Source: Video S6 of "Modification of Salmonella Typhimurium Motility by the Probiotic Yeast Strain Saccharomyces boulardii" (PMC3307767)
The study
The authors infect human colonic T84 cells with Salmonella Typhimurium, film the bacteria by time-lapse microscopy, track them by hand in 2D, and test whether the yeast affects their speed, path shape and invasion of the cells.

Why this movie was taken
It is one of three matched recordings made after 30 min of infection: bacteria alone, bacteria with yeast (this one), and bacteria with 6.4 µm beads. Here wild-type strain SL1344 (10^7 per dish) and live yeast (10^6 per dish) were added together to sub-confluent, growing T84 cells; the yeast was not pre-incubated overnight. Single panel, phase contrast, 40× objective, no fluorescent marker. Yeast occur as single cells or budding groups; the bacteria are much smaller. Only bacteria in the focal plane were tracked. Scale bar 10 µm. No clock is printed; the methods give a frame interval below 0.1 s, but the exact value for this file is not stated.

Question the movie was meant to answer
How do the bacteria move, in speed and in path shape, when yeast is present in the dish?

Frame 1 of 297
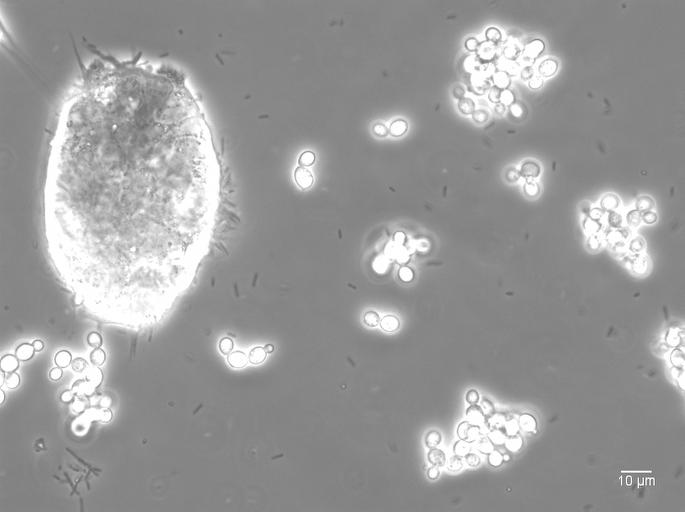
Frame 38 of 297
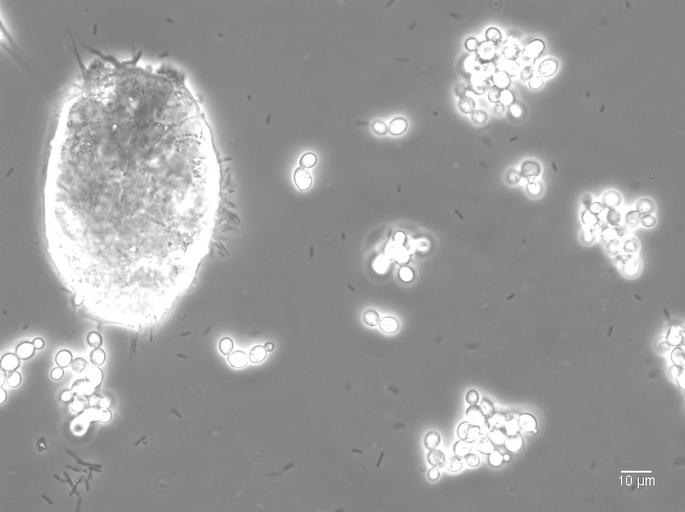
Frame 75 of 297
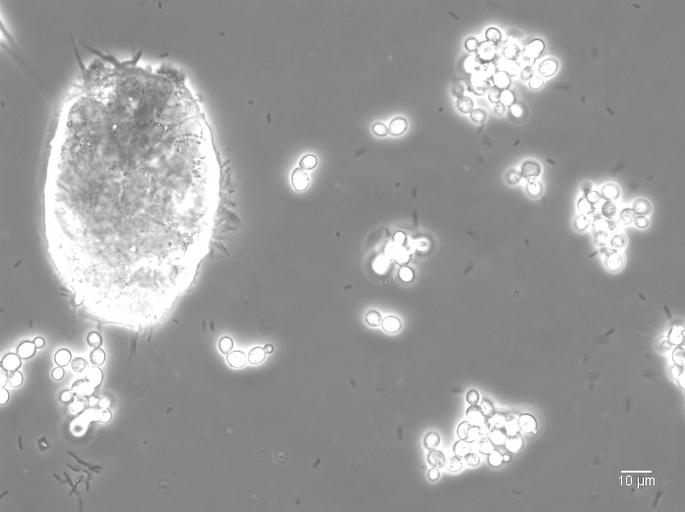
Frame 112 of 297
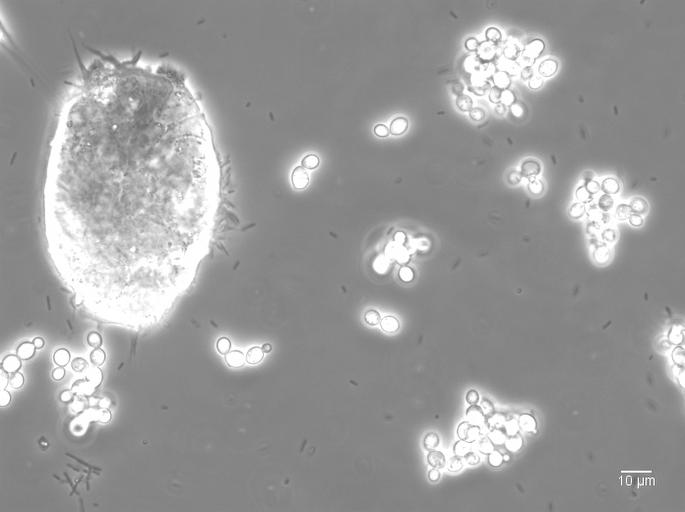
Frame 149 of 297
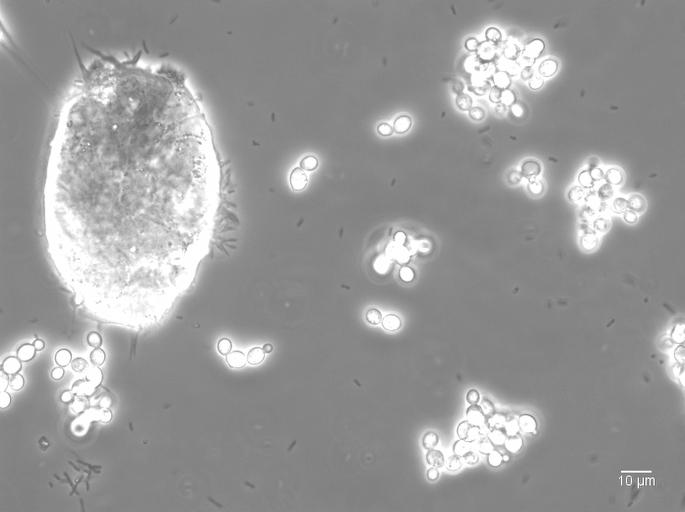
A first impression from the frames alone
A non-motile yeast clump turns about 115° in one sense, like a bacteria-driven rotor. Seen: the clump turns as a rigid body, always clockwise as displayed, and its centre drifts about 20 µm. It stalls, restarts, runs fastest at frames 149-260, and slows against the three-cell group. Neighbouring yeast only jitter. Established: yeast cannot swim, Brownian rotation of so large a body should be a degree or two per interval, and bacteria can turn asymmetric passive objects. Inference: hidden attached Salmonella, or swimmers trapped in the notch beside the side lobe, supply a one-sided torque. If so, yeast binding would not stop bacterial motors, and yeast would become moving cargo. Local flow is not excluded.

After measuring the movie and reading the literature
One yeast clump turns steadily among swimming Salmonella
In a dish of swimming Salmonella, one loose clump of yeast, which cannot swim, turned 113 degrees in one direction in about half a minute or less, the same direction in which the nearby bacteria tend to curve; bacterial pushing is the likeliest cause but was not tested.

The tests that would name the cause, the same clumps without bacteria or with paralysed flagella and with tracers, cannot be run on these files. What follows is one clump, 1 of 6 free yeast objects in this movie.

Yeast cannot swim, yet this clump turns. Rigid registration gives 113° clockwise as displayed and 20 µm of centroid travel over 297 frames. Of 29 ten-frame windows, 28 share the sign, and the mean-squared angle grows with exponent 1.90. The stage is still, four stuck yeast objects turn 1.3° or less, and five small loose groups only wander, two clockwise and three counterclockwise. The first reader's description is correct.

Two details change the picture. Much of the 'drift' is a swing about an off-centre region on the notch side (3.5 against 14 px rms), although that pivot itself wanders by about 12 µm. And a blurred, wobbling, bacterium-sized body sits at the notch almost throughout, almost still on the dish. It may be a tethered Salmonella, but it is as likely a pin as a motor.

Bacteria beside a surface circle with a fixed sense (established). Here 123 of 170 swimmer tracks bend clockwise, as the clump turns. For one clump this match has even odds by chance. Among flagella-less bacteria 0 of 18 yeast objects turn persistently, but none is a free clump of this size, so that control is incomplete. With wild type, 0 of 13 bead pairs turn, and in the overnight-yeast movie 2 of 20 groups turn over 30° with usable registration, both clockwise, amid bending and back-and-forth motion.

Broad flow is unlikely, since free yeast do not share it and one non-motile-looking neighbour moves differently. A small eddy, or a clump tipping about a contact, remains possible. I put bacterial driving at about 55%.

The source paper tracks only bacteria. Its Fig 5 plots this experiment and Fig 7 its model; yeast motion is absent from both and from the text. Salmonella binding to this yeast is known. The nearest physics is discs, and by citation colloidal aggregates, turning in the swimmers' sense in E. coli baths near glass; motile bacteria also carry non-motile spores. What is left as new is a single living yeast clump turning among Salmonella: an example of a probably known kind, with its cause inferred and not tested.

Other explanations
1) Local flow or convection (about 18%). Against: free yeast move 1-3 µm in mixed directions; one non-motile-looking cell 18-24 µm from the clump centroid moves +6 µm in x and about +1 µm in y while the clump moves -10 and -18 µm. For: only one hand-checked tracer, and the automatic slow-particle tracks were unusable, so a small eddy or flow at another height is not excluded.
2) Passive settling, tipping or release of a clump held at a contact point (about 17%). For: an off-centre pivot, only this clump does it, mass swings to one side. Against: in-plane, rigid, correlation 0.98 or more, with restarts.
3) Attraction to, or a hidden strand joining, the three-cell group (about 7%). For: it ends in contact and slows there. Against: rotation starts well before contact and the target does not approach.
4) Thermal rotation (under 1%). Against: 28 of 29 windows of one sign, exponent 1.90.
5) Stage rotation or image artefact (under 1%). Against: stuck objects turn 1.3° or less.
6) The visible notch bacterium alone is the motor (about 10%, a subset of the best reading). For: it persists and wobbles. Against: near the pivot, almost fixed on the dish.

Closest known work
Nearest opened: PMC13086583 (passages; Nat Phys 2026). Discs of 5-20 µm radius in an E. coli bath near glass rotate slowly clockwise, as the swimmers circle, faster with trapped cells; it also states that colloidal aggregates rotate clockwise on glass in such baths (its ref. 20; not found) and that bacteria turn asymmetric gears (refs 9, 10; not opened). Same: passive body tens of µm or less near glass, persistent one-sense rotation matching swimmer handedness. Different: E. coli, 6x10^8/ml, many made objects, mechanism tested. Left as new: a single living yeast clump among Salmonella, off-centre pivot, cause untested.
PMC8397704 (opened, a check, passages): motile bacteria carry non-motile Streptomyces spores by their flagella, and cells rotate around stuck spores; no turning of a large clump in the passages read.
PMC2811747 (opened, a check, passages): Salmonella binds S. boulardii, inhibited by mannose; no motion of aggregates in the passages read.
PMC3307767: source paper (opened).

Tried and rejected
Clump-fixed thrust versus dish-fixed force: not separated (R 0.72 vs 0.76). Motor flicker of the notch body: power only at the lowest frequencies, box contaminated by the clump edge, no use. Rim occupancy: notch and tip bins dark, tip contaminated by edge and neighbour. Automatic notch tracking failed after about frame 200. Automatic slow-particle tracks jump between cells and edges, not used as flow tracers. Swimmer bending was not sorted by height; S7 gave 68% clockwise of 148, S3 4 of 5, S9 no swimmers as expected. First multi-movie run returned nothing, repeated as 18, 19, 24.

